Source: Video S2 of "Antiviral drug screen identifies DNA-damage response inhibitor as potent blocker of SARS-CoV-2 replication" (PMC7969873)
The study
The authors screen protein kinase inhibitors, mostly developed for cancer and immune disease, for effects on SARS-CoV-2 infection in cultured cells, and test selected compounds in several human cell types. One of these is berzosertib, an inhibitor of the DNA-damage response kinase ATR.

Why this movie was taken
To look at the contractile function of human induced pluripotent stem-cell-derived cardiomyocytes (hiPSC-CMs) infected with SARS-CoV-2 and treated with berzosertib (250 nM), 3 days after infection. The cells were plated in 96-well plates at 100,000 per well. The movie is a single live transmitted-light (bright-field) view in grey, with no fluorescent marker, clock or scale bar. Frame interval, real duration and magnification are not given.

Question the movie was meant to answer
Do the cardiomyocytes in this culture beat, and if so, how often, how regularly, and how well coordinated is the movement across the field?

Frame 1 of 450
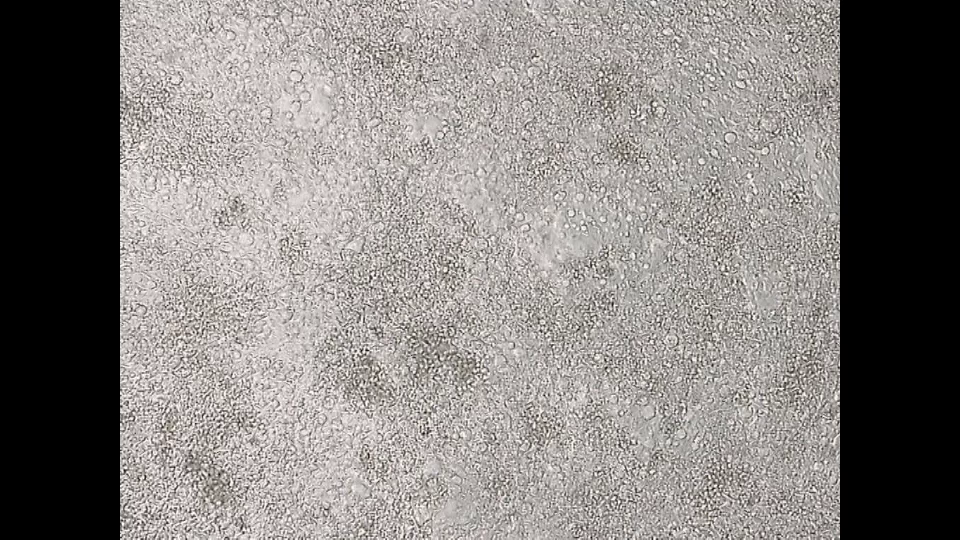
These hiPSC-derived cardiomyocytes form a crowded, nearly continuous sheet. It is thicker in dark, granular patches where cells probably pile up, and thinner in smooth, pale areas. In healthy cultures of this kind, pacemaker-like cells depolarise spontaneously, gap junctions pass the action potential from cell to cell, and calcium entering through L-type channels releases more from the sarcoplasmic reticulum. Sarcomeres then shorten, and because adherens junctions and desmosomes join the cells, the whole sheet tugs in rhythm.

SARS-CoV-2 enters cardiomyocytes through ACE2, and other studies report that it fragments sarcomeres, kills cells and stops beating. Berzosertib blocks ATR, a host kinase that the virus may exploit, so the experiment asks whether treated cells still contract three days after infection. The beat tests the whole chain at once: excitability, calcium handling, myofibrils and coupling.

Most of the sheet is still attached, with no large bare gaps, so enough tissue remains to conduct and pull. Many round, refractile bodies lie on or among the cells, especially over the thinner areas; they are probably dead or detaching cells or blebs, though infection, drug and ordinary plating losses could all produce them. A single still cannot show beating, and intact-looking cells may be electrically or mechanically silent.

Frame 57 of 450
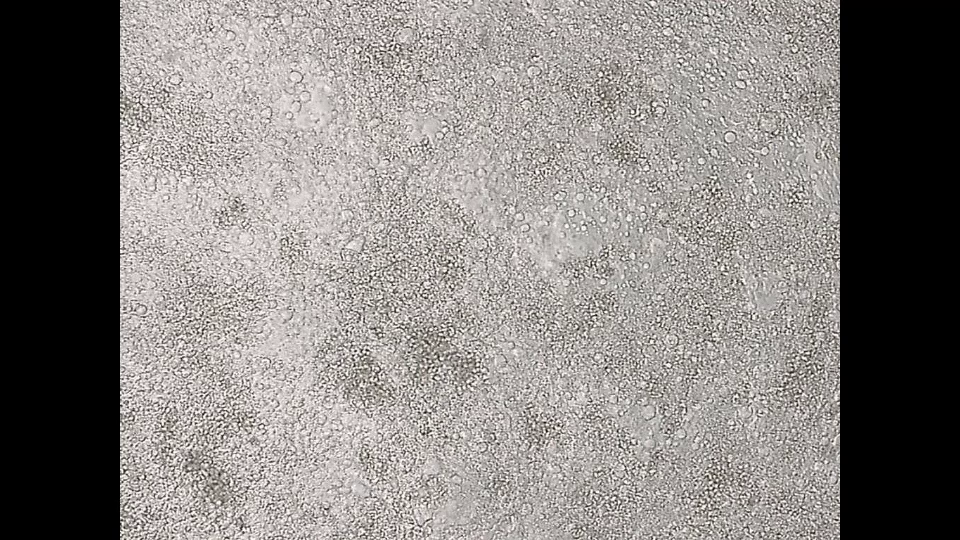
The cardiomyocyte sheet completes one full, field-wide beat in this interval, so its excitation, calcium release and sarcomeres all work. It lies nearly still until about frame 25. At frame 26 most of the sheet is displaced almost at once, typically by about 5% of a rounded body's diameter and in the most mobile spots by about a fifth. The rounded bodies and the thick patches are carried along with it.

The motion has two parts. An early pull is greatest around frames 28-29 and fades by about frame 32; a second displacement, often in the opposite direction, is greatest near frame 38. The sheet is almost back in its starting place by about frame 42 and rests through frame 57. Early shortening in some myocytes, followed by later shortening in the neighbours they had stretched, could produce this sequence.

Nearly simultaneous movement across the sheet fits one action potential spreading through gap junctions. One complete beat gives no rate or rhythm. At ordinary video speed it would last a little over half a second, normal for these cells. The sheet stays attached, with no new gaps.

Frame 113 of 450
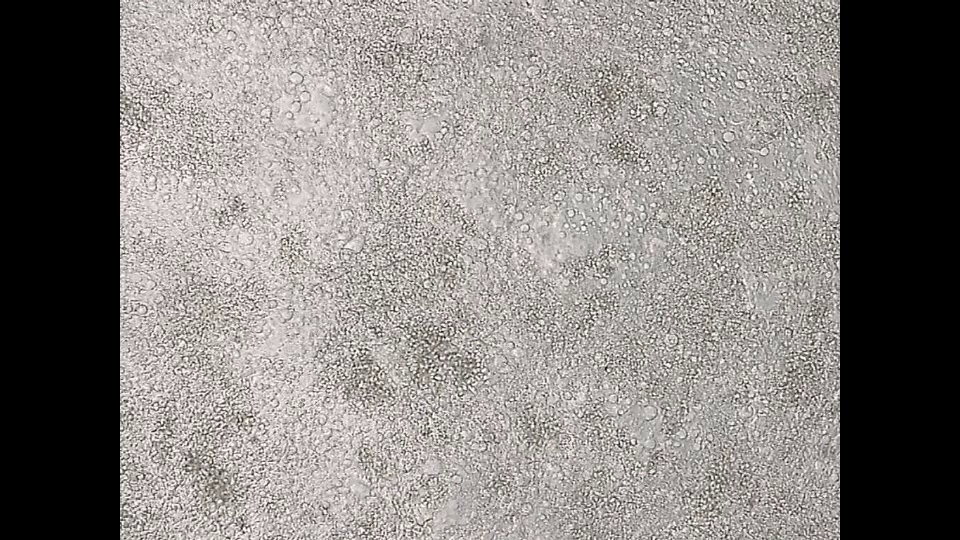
The cardiomyocyte sheet beats a second time and begins a third, so it is firing repeatedly. The second beat starts at frame 68, pulls hardest near frame 70, reverses into its later displacement near frame 79 and is almost over by frame 84. The myocytes then rest until frame 110, when the third pull begins; frame 113 lies close to the peak of its early part. The three starts, at frames 26, 68 and 110, are 42 frames apart, about 43 beats per minute if playback is real time at 30 frames per second.

More than four-fifths of the sheet is measurably displaced at frame 113, and neighbouring regions move in different directions, with the largest shifts near a fifth of a rounded body's diameter. This is neither drift of the dish nor a lone local twitch: many small groups are shortening together and dragging what lies between them. Each pull begins within a frame or two everywhere, as expected when gap junctions carry one action potential through the whole layer. The video's compression refresh recurs every 30 frames, so it cannot set this rhythm. The sheet stays attached, without obvious further cell loss.

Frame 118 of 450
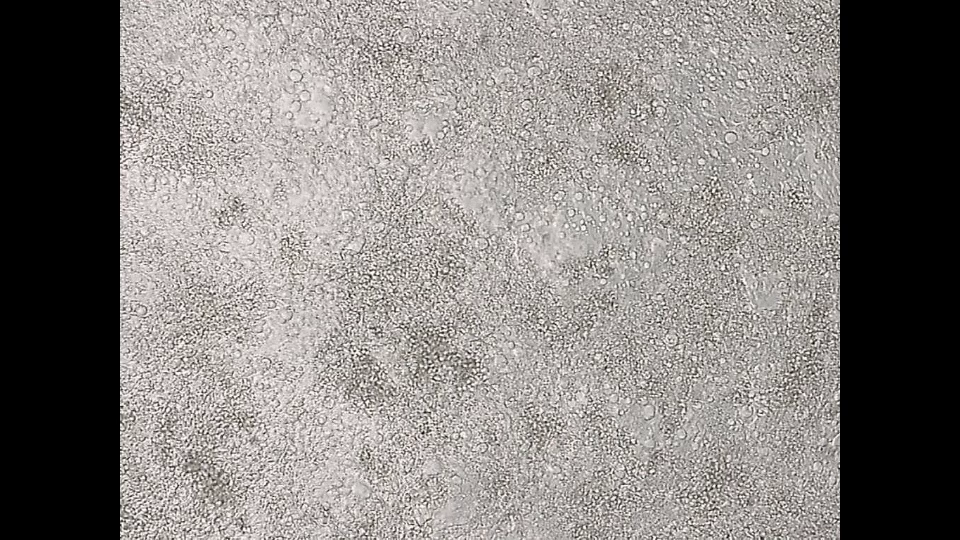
The cardiomyocyte sheet passes from the first to the second part of its third beat within these few frames. At frame 113 the early pull is near its greatest. It fades by about frame 117, and by frame 118 the sheet has entered the later displacement, in which many of the regions that moved most are displaced the opposite way from their resting positions. Attached rounded bodies on the upper flanks shift with this reversal, by up to about a fifth of their diameter.

Simple relaxation would bring the tissue back to rest and stop. Going beyond rest means something else is pulling: probably myocytes that shorten later, or hold their shortening longer, now stretch those that led. Elastic rebound is less likely, because a thin layer stuck to its dish should be heavily damped. This is an inference, since no calcium or voltage is recorded. Both parts involve most of the sheet, so the tissue is well recruited even though its shortening is not simultaneous everywhere.

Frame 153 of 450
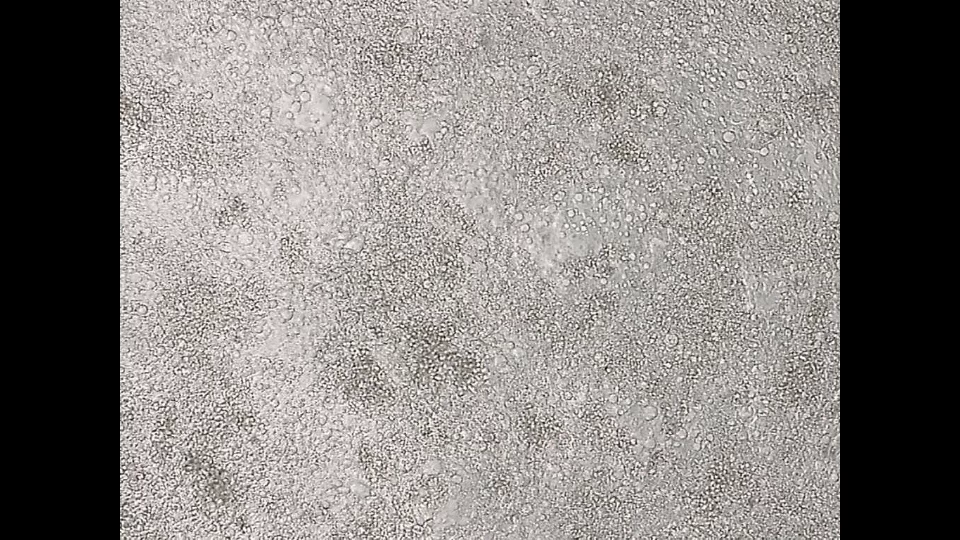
The cardiomyocyte sheet finishes its third beat, rests, and starts a fourth exactly at the end of this interval. The later displacement is greatest near frame 122 and has mostly gone by about frame 126, as myocytes pump calcium back into the sarcoplasmic reticulum and the stretched layer recoils. From about frame 131 to frame 149 the sheet is almost motionless, and its rounded bodies sit back in the same resting places, which shows that they are tethered rather than floating.

At frame 153 most of the sheet jumps again, in the same early pattern as the previous beats. The abrupt loss of grain across the thick patches at this moment comes from tissue moving faster than the compressed video can follow. The new beat starts 43 frames after the last, against 42 for the two spacings before it, so one steady pacemaker region probably drives the culture. The joined sheet is recruited within a frame or two, which argues against poor coupling between islands of myocytes.

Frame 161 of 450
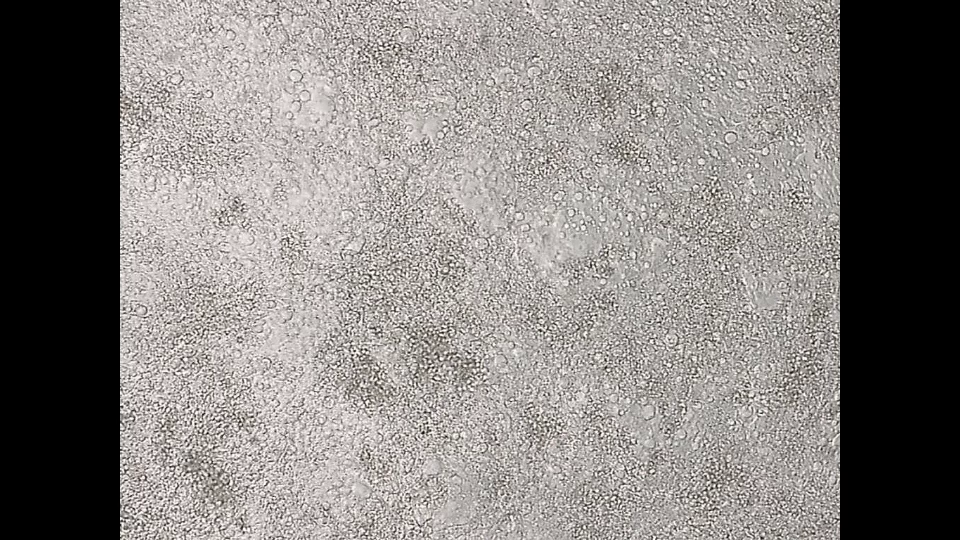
The cardiomyocyte sheet goes through the first half of its fourth beat here. The early pull lasts until about frame 156, dies back by frame 158, and by frame 161 the sheet is in the later, largely reversed displacement seen in the beats before. Nearly nine-tenths of the field is displaced at frame 161, including the lower sheet, mostly by around 5% of a rounded body's diameter and locally by about three times that. The angular body beside the central thick patch, which the early pull carries upward and outward, swings back and narrows as the direction changes.

The same regions move the same way at the same stage of each beat, so the pattern belongs to the tissue: particular groups of myocytes shorten early, and others shorten later or for longer. Probably one action potential triggers them all, with differences in calcium release, myofibril content or stiffness setting when each group wins the tug of war. At ordinary video speed, these eight frames last about a quarter of a second, so the final recoil is still to come.

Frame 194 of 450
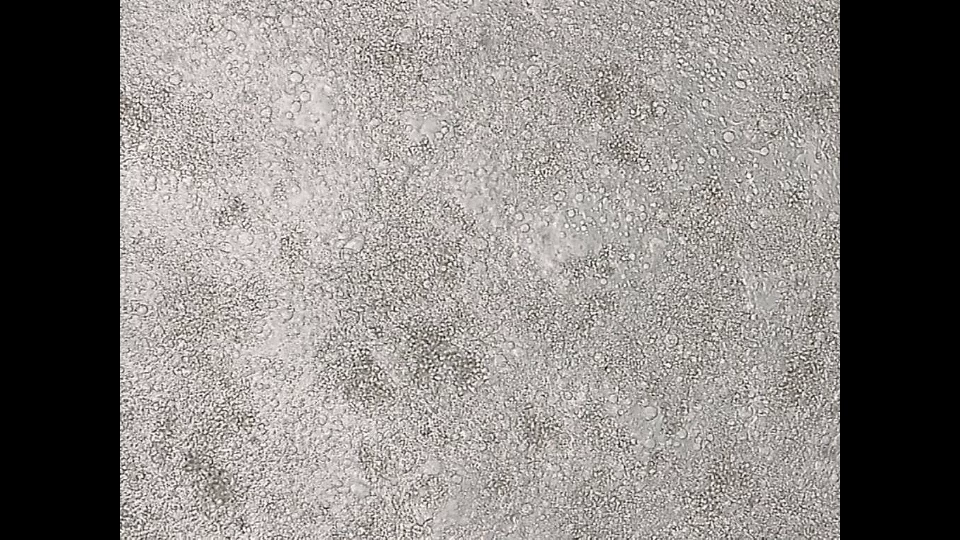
The cardiomyocyte sheet relaxes from its fourth beat, rests, and begins a fifth as the interval ends. The later displacement is greatest near frame 164, subsides quickly by about frame 168, and leaves only a slow tail of recovery. Quick and then slower relaxation is known from other hiPSC-cardiomyocyte sheets, where it has been linked to calcium removal by the reticulum pump and by sodium-calcium exchange [PMC7511828]; this movie shows motion only.

From about frame 174 to frame 191 the sheet is as still as it ever is. A faint movement at frame 193 becomes a broad pull at frame 194, already displacing about three-quarters of the field. The start comes 41 frames after the last, within a frame or two of every earlier spacing, so pacing remains regular. The two thick lower patches do not close the thin strip between them; they shift past each other as neighbouring areas shorten. They are therefore mechanically joined to the beating sheet, though the main shortening lies elsewhere.

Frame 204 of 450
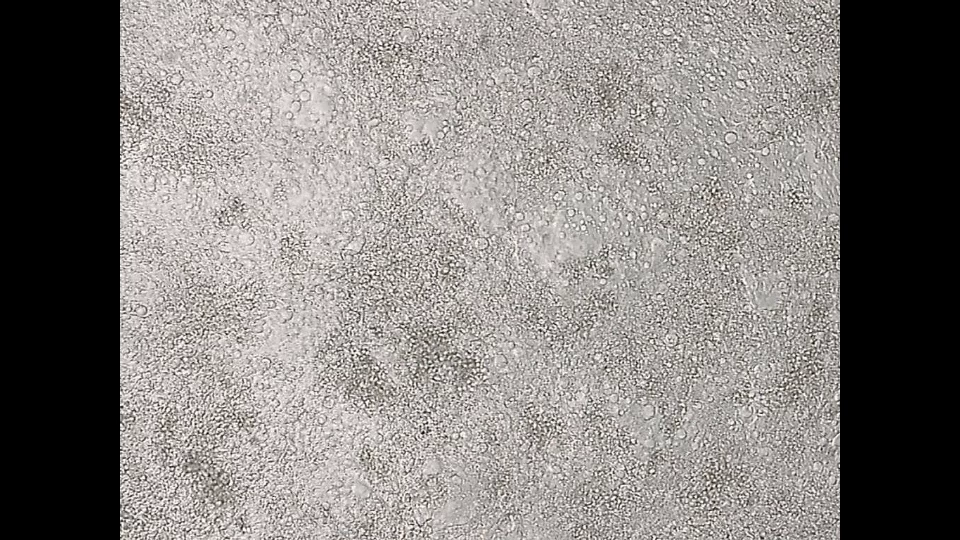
The cardiomyocyte sheet performs most of its fifth beat in this interval. The early pull peaks near frame 196, fades by about frame 200, and gives way to the later displacement, which is strongly developed by frame 204. Most of the sheet takes part in both.

In the early part, small foci scattered across the field shrink by roughly 1-3% while the areas between them stretch. In the later part a different set of foci shrinks, and many of the first set are stretched. The sheet therefore has no single contracting centre; it works as a patchwork of myocyte groups that share one trigger but shorten at slightly different times. Other spontaneously beating hiPSC-cardiomyocyte sheets also start contracting at several sites with different delays after excitation, which wastes force inside the sheet [PMC7511828]. That would explain why full recruitment here yields only small net movement. The angular body beside the central thick patch narrows because the tissue under it changes direction. No recoil is complete yet.

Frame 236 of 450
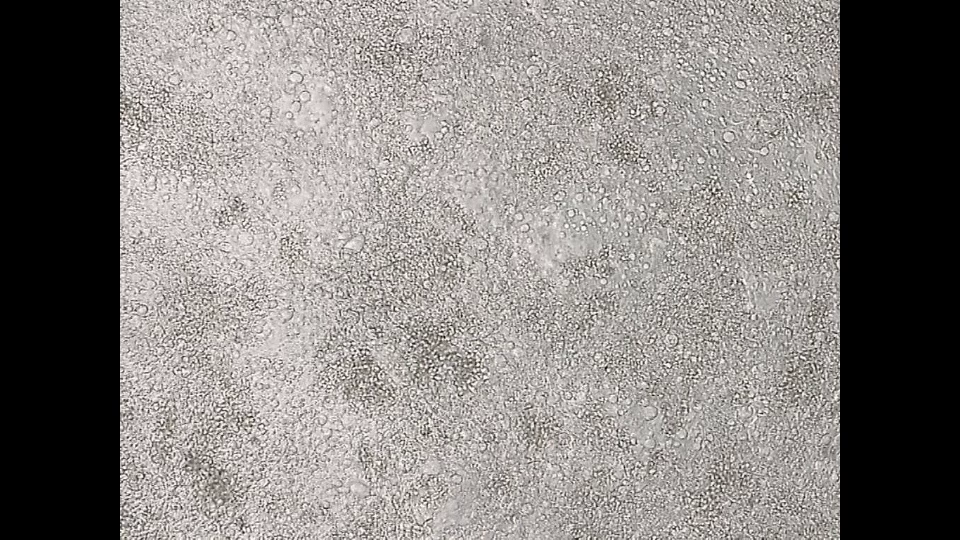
The cardiomyocyte sheet completes its fifth beat, rests fully, and starts its sixth at the end. The later displacement is greatest near frame 206 and mostly gone by frame 210, so the beat has lasted about 16 frames since it began at frame 194, roughly half a second if playback is real time at 30 frames per second. The angular body beside the central thick patch regains its broad resting outline as the myocytes lengthen and the layer springs back.

From about frame 214 to frame 234 nothing moves measurably. This is a true diastolic pause, with no fibrillation-like quivering and no stray twitch in any part of the field, so no region is firing on its own. At frame 236 the early pull returns, already over nearly three-quarters of the sheet, and the thick patches lose grain because they are moving. The spacing is 42 frames. Recovery, pause and renewed firing on schedule show that calcium handling resets completely between beats.

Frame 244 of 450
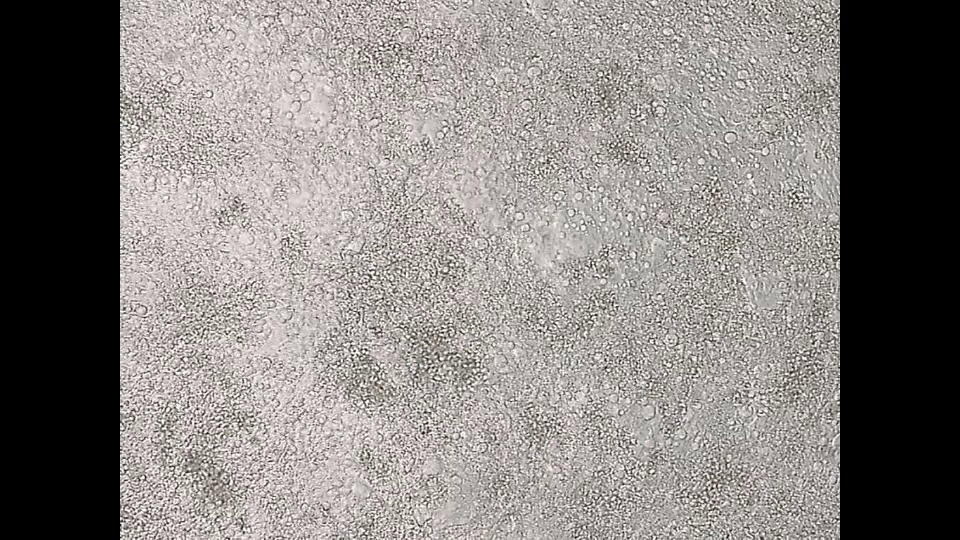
The cardiomyocyte sheet carries its sixth beat from the early pull into the reversal. Displacement is greatest at about frames 237-239, falls back by frame 243, and at frame 244 the later pattern is taking over. The angular body beside the central thick patch follows this closely: the early pull swings it upward and outward, then it returns and narrows as the direction changes. The rounded bodies on both upper flanks also change direction, and the lower sheet moves too, much of it the opposite way.

The displacement pattern repeats that of earlier beats almost exactly, in direction and in size. Each action potential therefore recruits the same myocytes with about the same calcium release and force, with no sign of alternating strong and weak beats or of fatigue. The thick lower patches are displaced as far as other parts of the sheet but do not shorten toward each other, so they seem to be carried or stretched by their neighbours. The recoil has not yet followed.

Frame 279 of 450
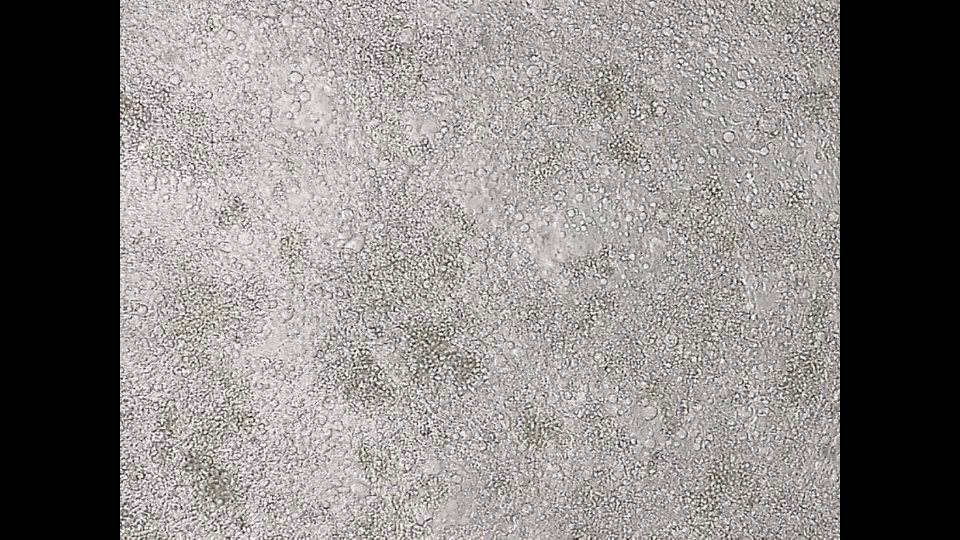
The cardiomyocyte sheet finishes its sixth beat, rests, and begins its seventh at the end. The later displacement peaks near frame 248 and is nearly gone by frame 254, when the angular body beside the central thick patch has its broad outline again. Myocytes clearing calcium let the stretched layer spring back, and the rounded bodies return to the places they held before the beat.

The sheet is then essentially motionless from about frame 258 until shortly before the end, the pause during which pacemaker-like cells depolarise slowly toward threshold. By frame 279 the early pull is under way over about three-quarters of the field, 43 frames after the last start. The opposite shifts of the upper flanks and the lower sheet at this moment are a real part of that pull, the same arrangement as at the start of earlier beats. Relaxation, pause and restart thus form a complete cycle, and regular sheet-wide activation is well supported.

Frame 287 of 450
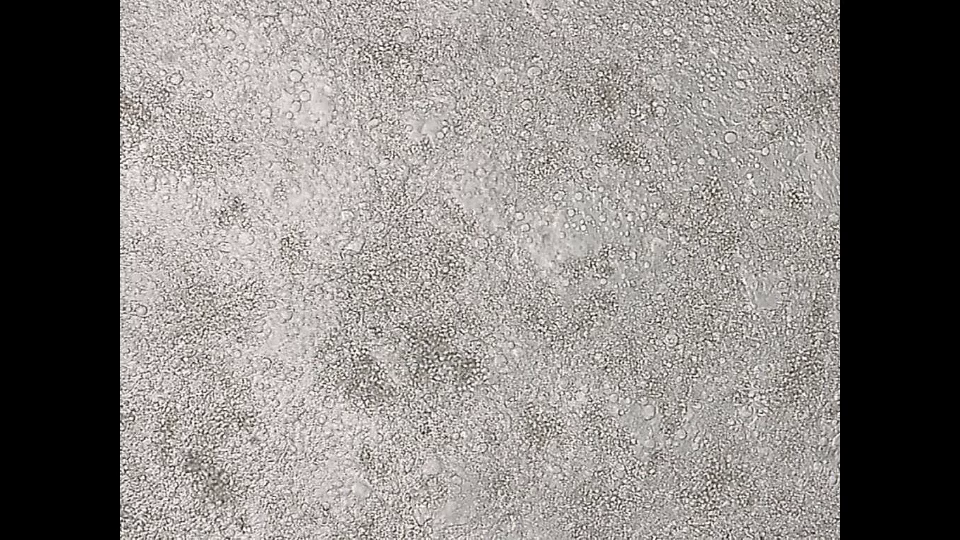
The cardiomyocyte sheet goes from the early pull of its seventh beat into the reversal. The sheet is already displaced at frame 279; displacement grows to its greatest at about frames 281-282, falls back by frame 286, and at frame 287 the later pattern is appearing. More than four-fifths of the field is involved, lower sheet included. The angular body beside the central thick patch is first swung outward, then shrinks to a smaller outline as the tissue under it reverses.

Seven starts are now evenly spaced at 41-43 frames, about 43 beats per minute if playback is real time at 30 frames per second. Such regularity points to one dominant pacemaker region firing steadily and gap junctions passing each impulse to the rest, since competing pacemakers would give uneven intervals or patches out of step. The later myocytes stretch the earlier ones in the same places as before, so the uneven timing of shortening is a fixed feature of this tissue rather than an arrhythmia. No recoil is visible yet.

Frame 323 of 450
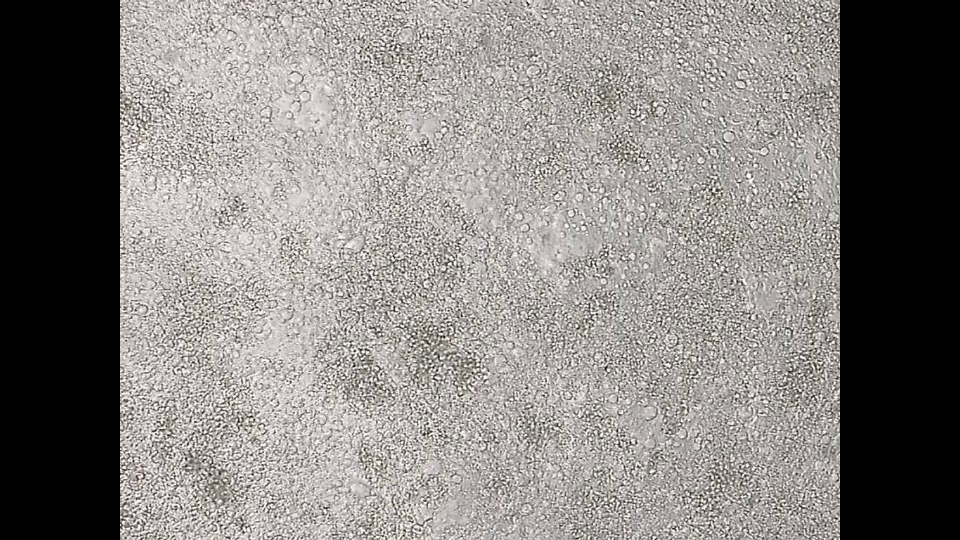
The cardiomyocyte sheet relaxes from its seventh beat, pauses, and starts its eighth just before the interval ends. The later displacement is greatest near frame 290, has mostly gone by frame 294, and the sheet is at rest by about frame 298, with the angular body beside the central thick patch broad again. The myocytes then stay quiet for about 20 frames, as expected once cytosolic calcium has fallen and before the next spontaneous depolarisation.

A small movement near frame 320 becomes a broad pull at frame 322, and by frame 323 about four-fifths of the field is displaced. The softened grain of the thick patches and the changed outline of the angular body both mark this pull, because moving detail is blurred by compression. The start lies 43 frames after the previous one, so the rhythm holds. Recruitment is wide, not confined to the tissue around the angular body, but each group moves only a small fraction of a cell's width.

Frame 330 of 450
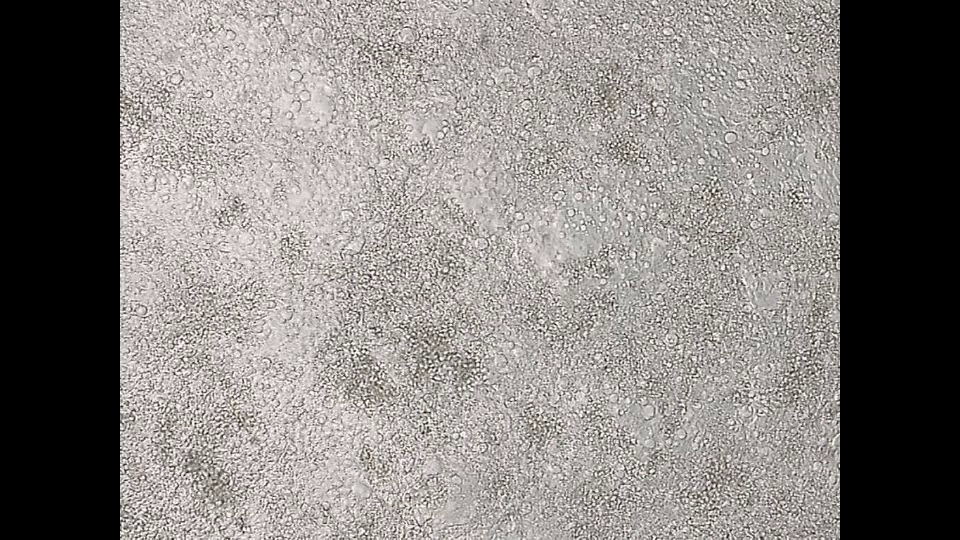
The cardiomyocyte sheet moves through both parts of its eighth beat here. The early pull, already strong at the start, is greatest near frames 324-325 and fades by about frame 328; by frame 330 the later, largely reversed displacement has taken over. The angular body beside the central thick patch becomes smaller and roughly triangular at frame 328, which marks this change of direction. It is not the start of the beat, which came several frames earlier.

About four-fifths of the sheet is displaced at frame 330, typically by some 5% of a rounded body's diameter and locally by about three times that. Both thick lower patches move with it, without closing the strip between them. The order is the same as in earlier beats: one set of myocyte groups shortens first, then another set shortens and stretches the first. A fixed mixture of faster and slower, or stronger and weaker, myocytes could produce it, though structure below the surface cannot be seen. The final recoil has not yet come.

